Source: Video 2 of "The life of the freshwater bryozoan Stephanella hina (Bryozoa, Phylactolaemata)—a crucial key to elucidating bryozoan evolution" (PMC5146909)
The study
The authors collect colonies of the freshwater bryozoan Stephanella hina from ponds in Japan (Tsukuba area, February and April) and film living specimens to document colony form, anatomy and behaviour. Each individual (zooid) carries a tentacle crown, the lophophore, used for filter-feeding, and is surrounded by a transparent, jelly-like outer secretion, the ectocyst.

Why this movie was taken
It is part of the basic description of a single living zooid, seen from above. No stain or fluorescent marker; colours are natural. Single panel, filmed with a Nikon J1 camera on a Nikon SMZ 1500. The paper names the tentacles, the intertentacular membrane (between the tentacles, around the outer margin of the lophophore) and the epistome (a flap over the mouth opening, with a reddish hue). No treatment or stimulus is stated for this clip. No clock or scale bar is visible in the frames supplied; many frames of the file are duplicates.

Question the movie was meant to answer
What does the lophophore of a living zooid look like from above, and what, if anything, does the animal do during filming?

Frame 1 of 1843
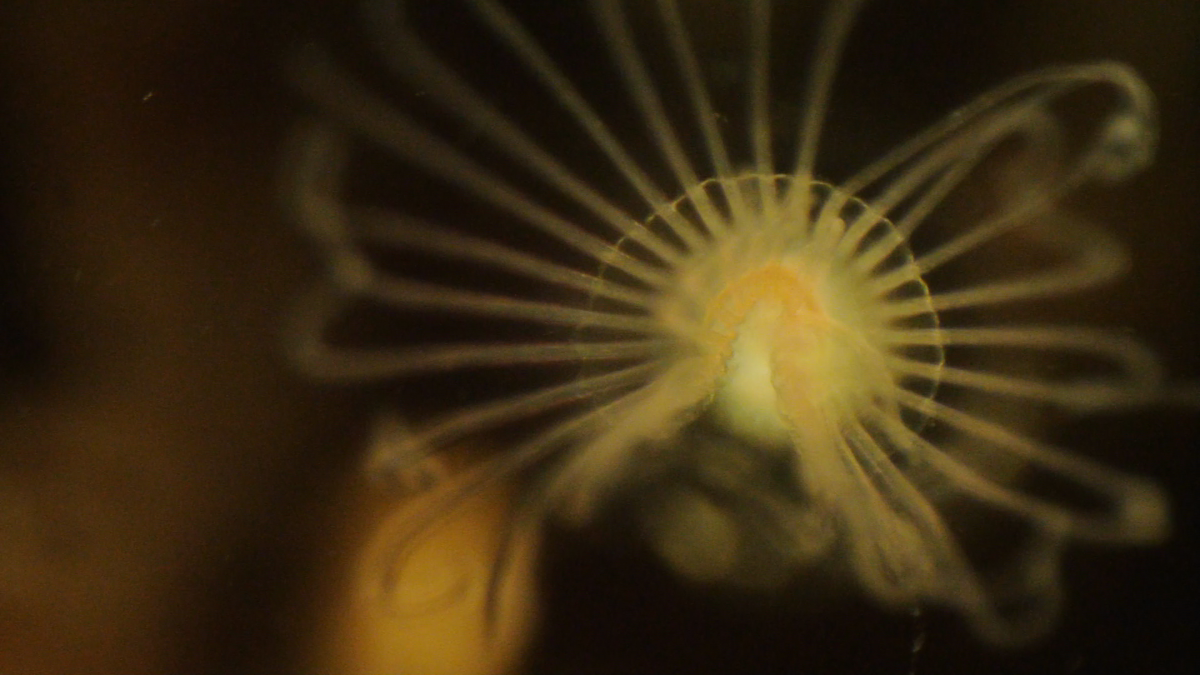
The zooid is everted and holds its lophophore open, the posture in which a phylactolaemate feeds. Its tentacles radiate from a horseshoe-shaped base whose two arms extend toward the anal side, and the scalloped line crossing the tentacles near their bases is the free edge of the intertentacular membrane joining neighbours around the outer margin. The reddish-orange arch at the bend of the horseshoe is the epistome, which overhangs the mouth. The pale mass between the arms is probably part of the gut seen through the transparent body wall.

In other phylactolaemates, cilia along the tentacles draw water into the crown and out between the tentacles, while captured particles pass to the mouth. Body-wall muscles pressurise the coelom to push the lophophore out, and retractor muscles can quickly pull it in. The cilia are not resolved here, so the posture is consistent with feeding but does not prove it.

Most tentacles are long and straight near their bases, but several on both sides bend or hook at their tips. This could be active flexing, or they may be pressing against a surface; one still cannot decide. With no stated stimulus, the clip tests what the animal does spontaneously: tentacle flicks, epistome movements, swallowing or withdrawal.

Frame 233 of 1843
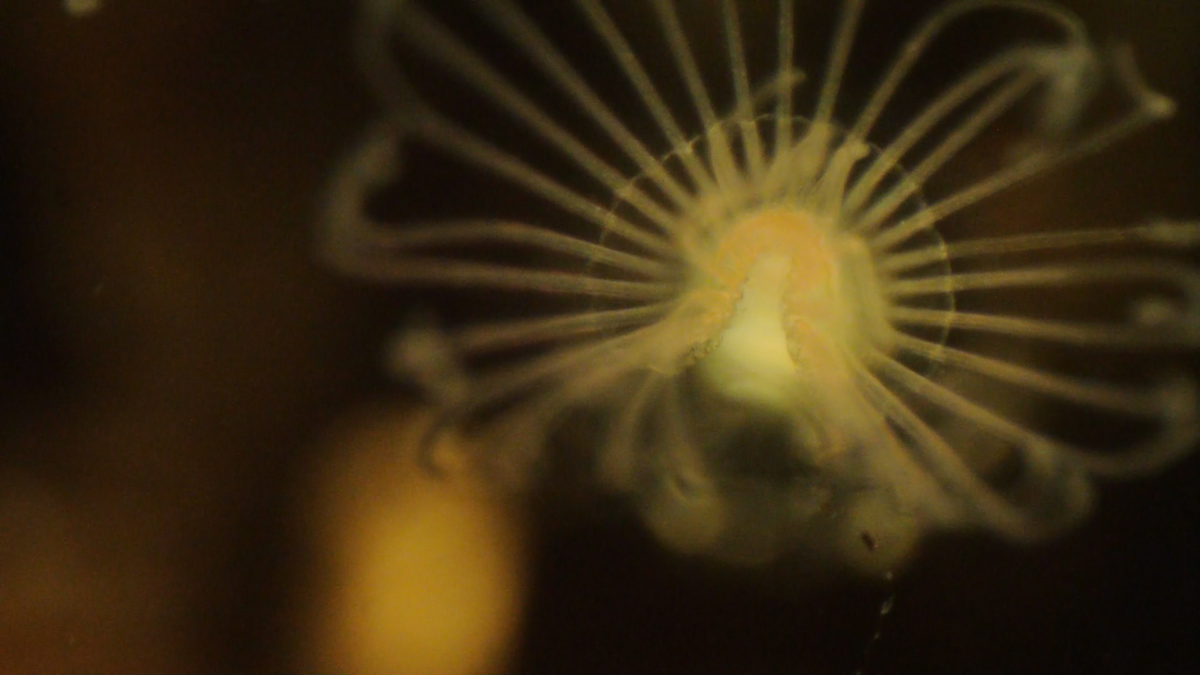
The zooid stays everted and slowly reorients its crown while individual tentacles change their bend. The two lophophore arms look shorter, tentacles show between them on the anal side, and more of the pale mass is exposed; together these suggest that the crown tilted, most clearly late in the interval. Body-wall muscles and coelomic pressure could produce such a lean, though some shift of view and focus contributes. The broader-looking epistome may therefore reflect tilt rather than active opening.

Near the mouth, a tentacle that first looked like a short stub now shows a longer shaft with a hooked tip, so it was probably curled or seen end-on and has unbent. On the flanks, hooked groups rearrange and one tip separates from its neighbours. This independent movement favours flexing by tentacle muscles, without ruling out surface contact. There is no withdrawal, and neither particle capture nor swallowing can be seen.

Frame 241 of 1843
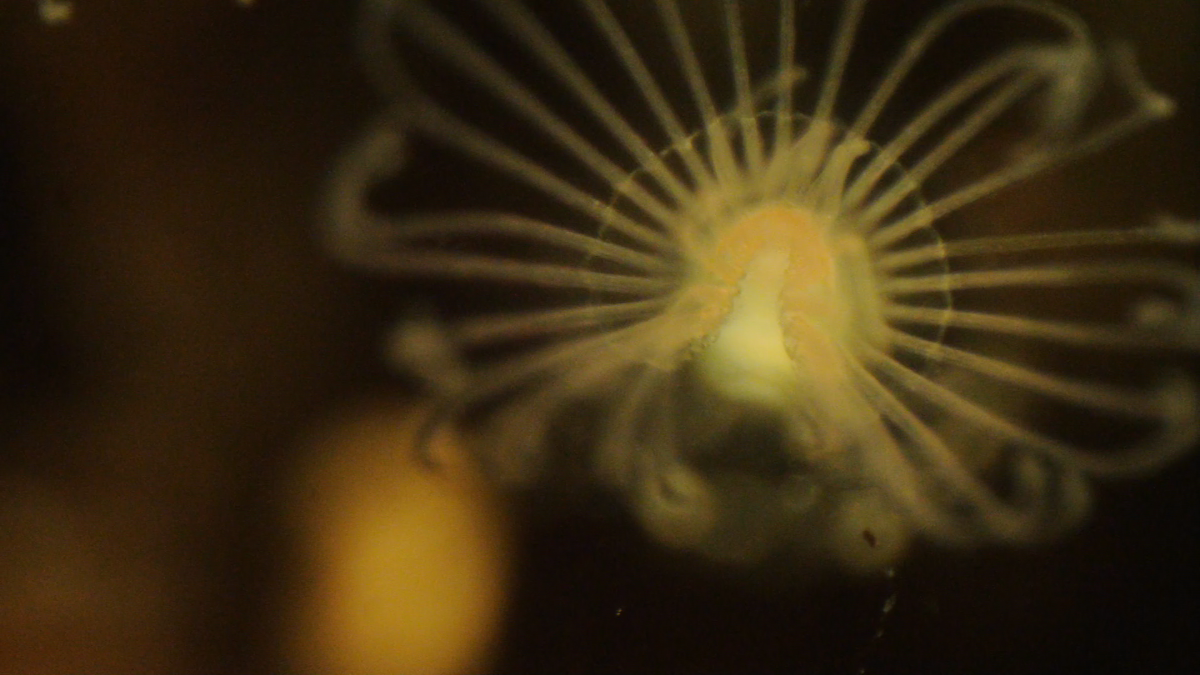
The zooid holds its feeding posture, with the crown everted, the intertentacular membrane spread and the epistome unchanged over the mouth region. Over this short interval most tentacles keep their bends, including the hooked groups on the flanks and the unbent tentacle near the mouth. Such stable hooks fit either sustained muscle tone or resting contact.

The only tentacle change is on the anal side, where curled tips on one flank become easier to separate. This may be slight flexing or further tilt, as background objects also shift relative to the crown, but a focus change could contribute.

A small particle appears beyond the anal side and moves steadily away from the crown. In other phylactolaemates, water driven by tentacle cilia leaves between the tentacles, so this may be outflow. One particle cannot exclude simple drift, and no capture or swallowing is visible.

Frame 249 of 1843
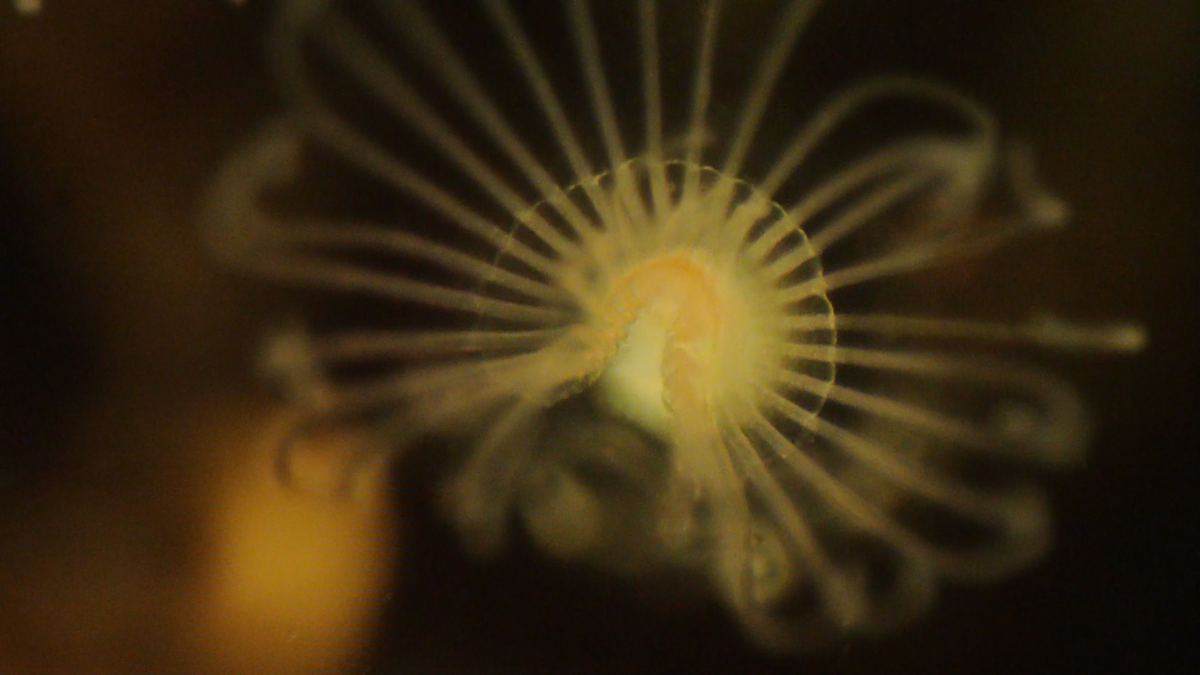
The zooid's crown rolls sideways while staying fully everted, and most of the turn comes late in the interval. One lophophore arm swings across the pale mass and shows along its length, while the other is seen more edge-on. The tentacles of the first arm, bunched on the anal side before, now fan out as separate shafts with curled tips. Those on the other arm crowd together, and the intertentacular membrane becomes clearer on the fanned side. The arm now partly covers the pale mass, supporting its place beneath the lophophore, as expected for gut.

The elongated neighbour swings the same way by about as much, while the out-of-focus background moves less early in the swing. The group is therefore probably being pushed, by moving water or a touch out of view, and the crown leans on its soft trunk. Uneven contraction of this zooid's body-wall muscles cannot be excluded, but it would not readily carry the neighbour along.

Most flank hooks persist through the turn. One tip on the crowded side now shows as a wider loop, either uncurled or seen from a new angle. The epistome looks slimmer, probably from the oblique view, with no clear flap movement.

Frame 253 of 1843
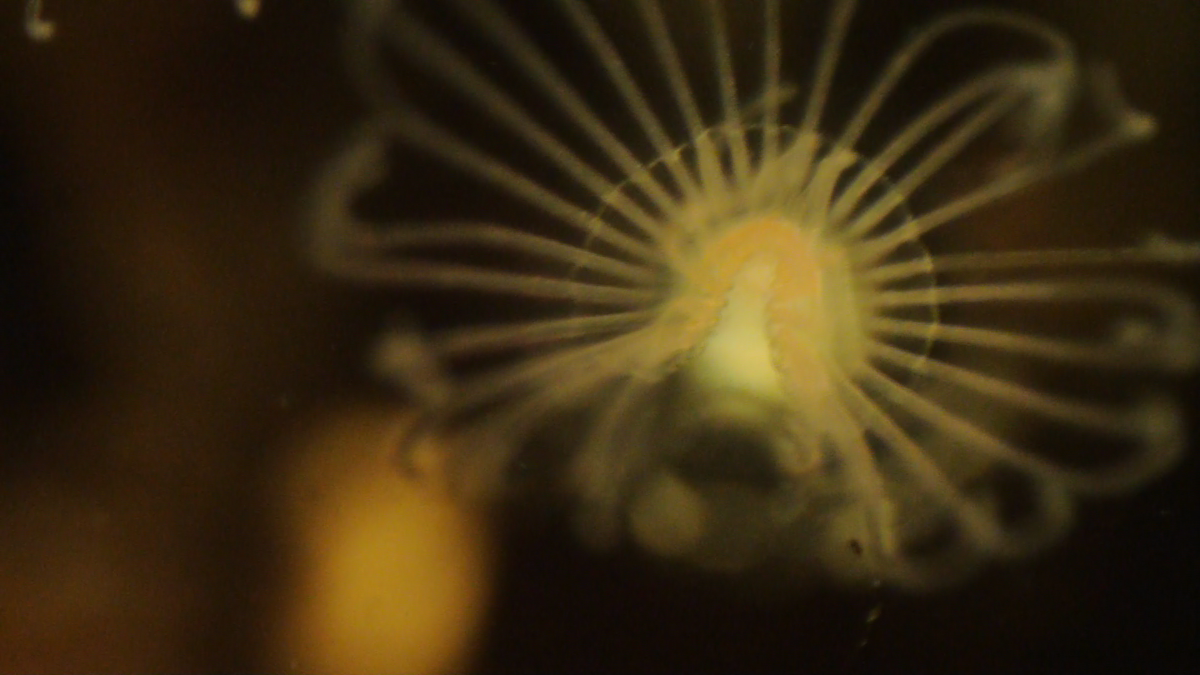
The zooid's crown swings back and tips upright again, remaining fully everted. The arm that had swung across the pale mass moves off it, the two arms again frame it more evenly, and more of it and of the rounded bodies beneath is exposed on the anal side. The elongated neighbour swings back at the same time, and both come to rest close to where they stood before the roll. A shared out-and-back movement fits passive recoil of soft-bodied animals after a push better than relaxation of this zooid's own body-wall muscles, although some muscular righting could help.

The wide loop on the crowded flank closes to a small hook as the crown turns back, so its earlier opening was perhaps mostly a change of view. Most other hooks persist. Beside the mouth, a few short, thick-ended projections stand out more, possibly tentacles bent inward or foreshortened.

A dark speck and a broken string of particles lie near one arm's anal end. The string has been there since the opening frames and returns to its place after the swing, so it is probably held loosely, perhaps in mucus, rather than newly released.

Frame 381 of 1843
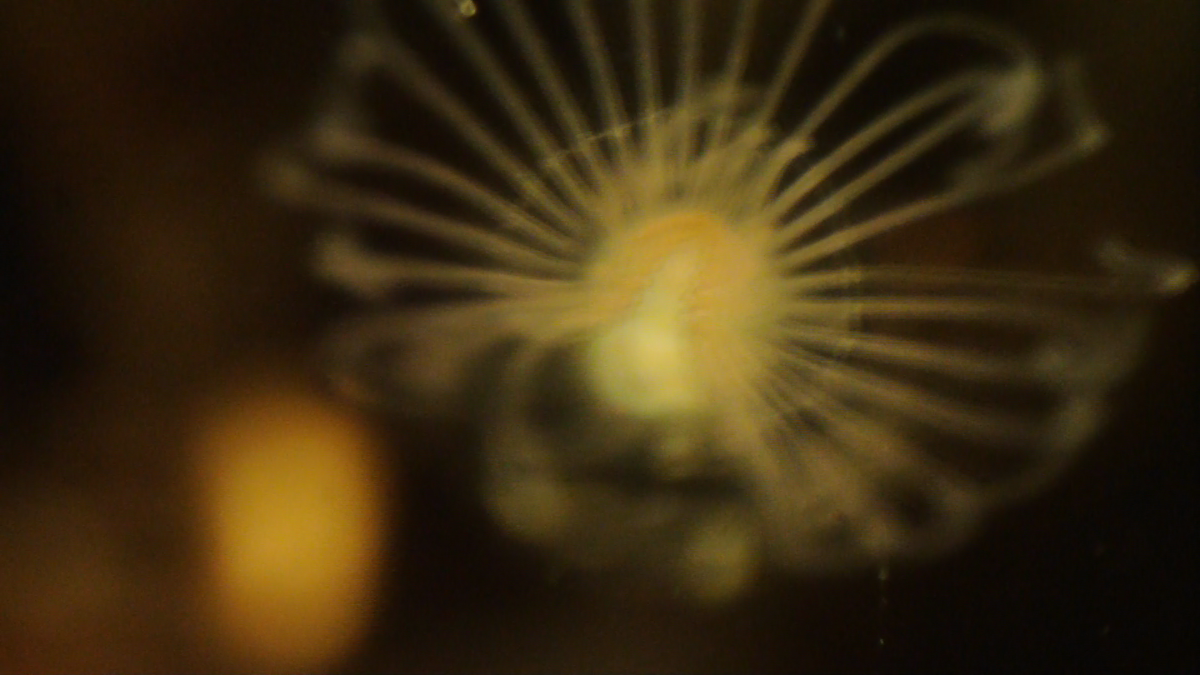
The zooid stays everted and holds nearly the same posture for most of this interval, apart from a few slight sways, and its crown then rolls sideways again late on. One arm foreshortens and its tentacles crowd together, while the other opens into a dense fan on the anal side. The pale mass emerges as a rounder lobe beside the crowded arm, and the rounded bodies beneath it shift relative to the crown. The elongated neighbour swings the same way by a similar amount, while the out-of-focus background shifts less. Repeated, shared swings point to recurrent pushes on the group, from moving water or a touch out of view, more than to intermittent contraction of this zooid's body-wall muscles. The epistome looks flatter, but tilt and softer focus prevent reading flap movement.

Before the turn, two tentacles that formed a joined bend on one flank separate into distinct tips. Hooks on the opposite oral flank persist, favouring local flexing or loss of contact between those tentacles.

The particle string lingers near the anal side, slowly separating from the crown. It could be drifting, or loosely held in mucus; it shows no strong outflow.

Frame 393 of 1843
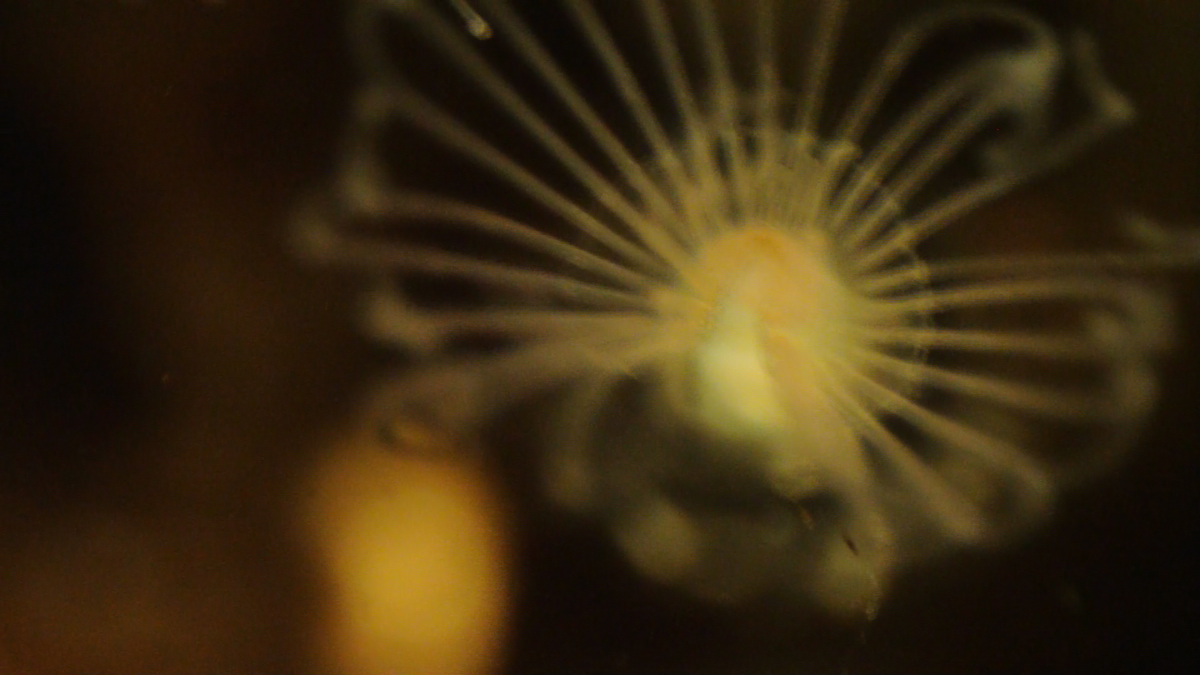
The zooid's crown swings further toward the anal side and then comes back, staying everted throughout. The swing comes first: the arms lengthen into view and their tentacles reach over the rounded bodies beneath. It then recovers, with the arms foreshortened and the pale mass and rounded bodies exposed again. The elongated neighbour makes the same excursion and return, so this is probably the second half of one shared sway that began late in the previous interval. A passing pulse of water, or a touch out of view, followed by elastic recoil explains both animals better than this zooid's own muscle contraction.

The hooked group on the oral flank and the straight tentacle beside it ride through the swing almost unchanged. Tips pressed on a fixed surface should drag or re-bend, so this favours bends held by the tentacles themselves, probably by muscle tone.

The particle string, which earlier seemed to be leaving, now lies beside a rounded body, weakening the outflow reading. The epistome's changing outline follows the tilt, and no swallowing is visible.

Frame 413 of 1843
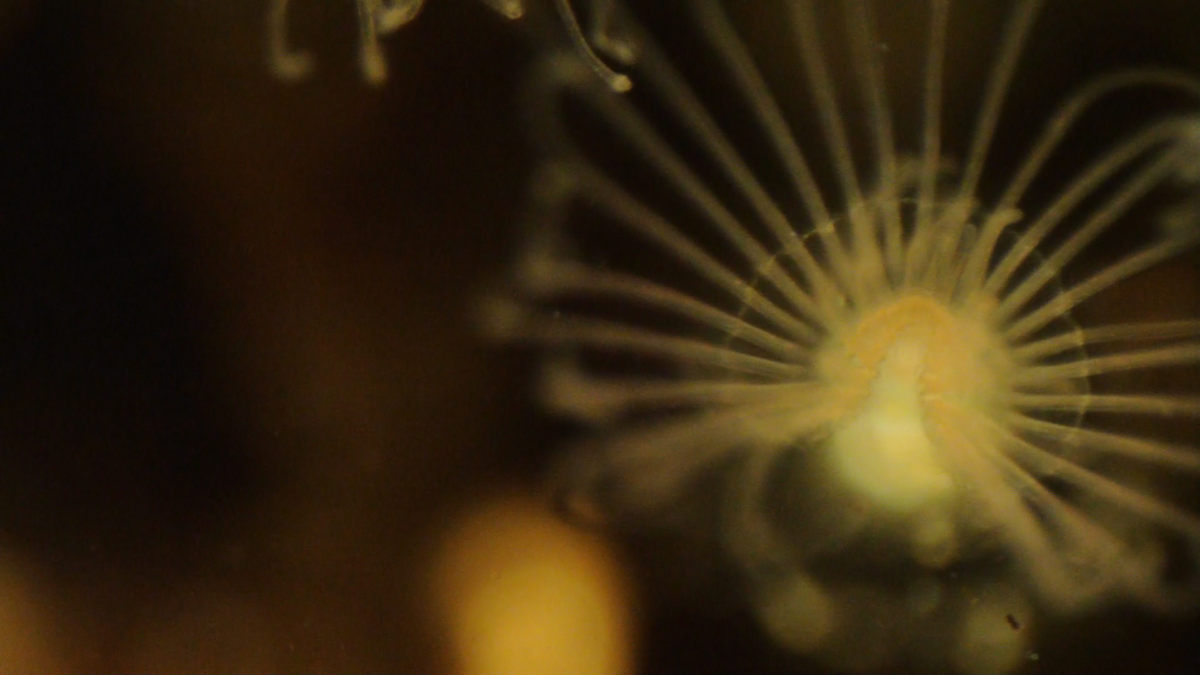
The zooid holds its crown everted and settles after the last sway, with only a small further turn. The arm that overlapped the pale mass draws aside early and leaves more of it exposed as a rounded lobe between the arms. Most other displacement is shared with the fixed background, so it reflects the view moving. A slight sideways sway midway largely reverses; the elongated neighbour shares it while the background does not, so it is probably another weak push on the group rather than an adjustment by this zooid alone.

Neighbouring tentacles, now more fully in view beyond the oral flank, probably belong to another zooid. Their tips are hooked too, so bent tips may be a common posture here, although both crowns could be touching the same surface. This zooid's own hooks and its short bent tentacle near the mouth persist.

The intertentacular membrane can be traced around much of the oral margin, largely through better focus. A dark speck still rides beside a rounded body, suggesting it is lodged there, perhaps in mucus or ectocyst. No epistome flap movement or swallowing is visible.

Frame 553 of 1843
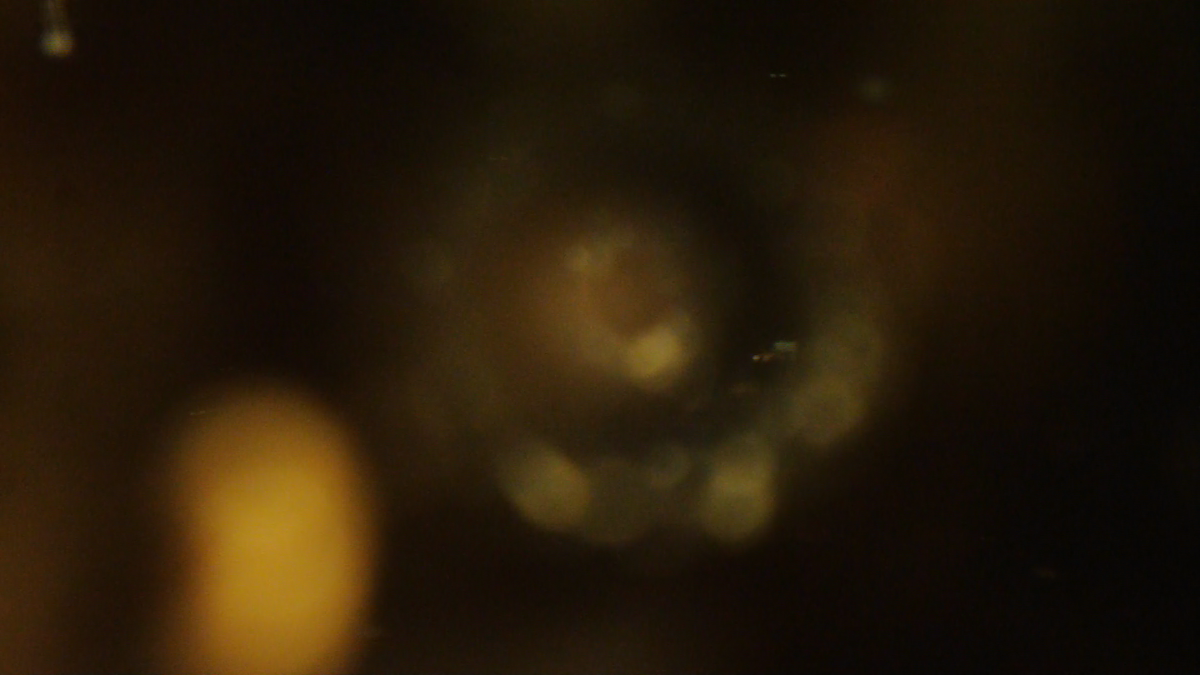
The zooid withdraws its lophophore, apparently in response to a jolt. The view first slides until a neighbouring crown hangs well into it, and this zooid turns slightly and recovers. Then the scene jumps abruptly, the largest sudden change so far: the neighbour's crown is thrown sideways, and this zooid's oral tentacles trail behind as blurred, bent shafts, already dropping out of focus. Within about eight frames of standing open, the whole crown, epistome and pale mass are gone, leaving a blurred, rounded mass.

In other phylactolaemates, paired retractor muscles running from the body wall to the lophophore and gut pull the polypide inward and fold the tentacle crown into the body (PMC5688826). That is probably what happened here. The neighbour was swept by the same jolt yet stays everted, with its tips still hooked, so the disturbance was not by itself enough to make every zooid retract. This zooid may have been pushed harder or have a lower threshold; the jolt's cause is unseen.

The pale mass leaving with the crown fits gut. The rounded bodies stay behind, partly encircling the withdrawn zooid, so they probably belong to the surrounding body wall, ectocyst or colony. The zooid then remains retracted, with no re-eversion.

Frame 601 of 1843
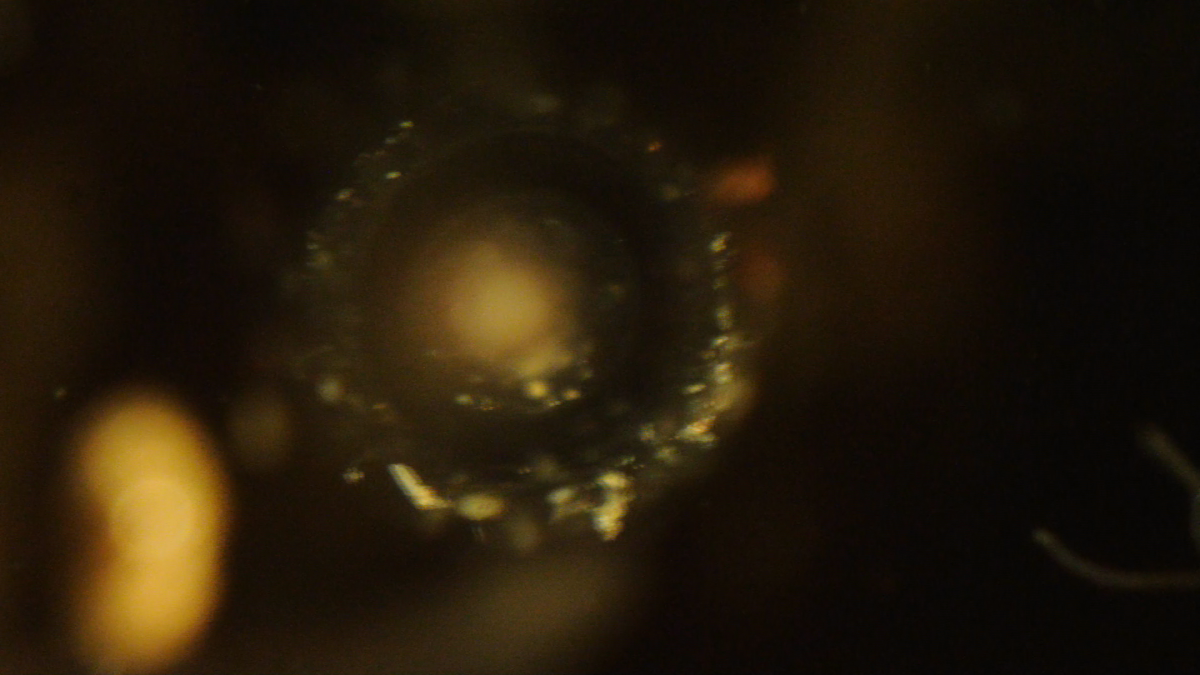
The zooid stays retracted, and a deeper focus now shows what it withdrew into. Its margin carries a broad ring of small bright particles, with a smaller ring around the central pale glow. Most of the earlier "rounded bodies" resolve into these particles, so they were probably defocused debris rather than body wall, as I suggested earlier. In *Stephanella* the ectocyst is a transparent jelly, so the outer ring probably marks grains stuck to its surface. The smaller ring may outline the infolded rim of the orifice.

As focus deepens further, the inner ring partly blurs while the pale glow strengthens. This suggests tissue beneath the opening, probably the withdrawn polypide with its gut, but no tentacles can be traced there.

Curved filaments coming into view at a distance are probably tentacles of another zooid, suggesting that it is still everted. The retracted animal shows no re-emergence; sustained retractor tension or delayed repressurisation of the coelom could keep it in, though neither can be seen.

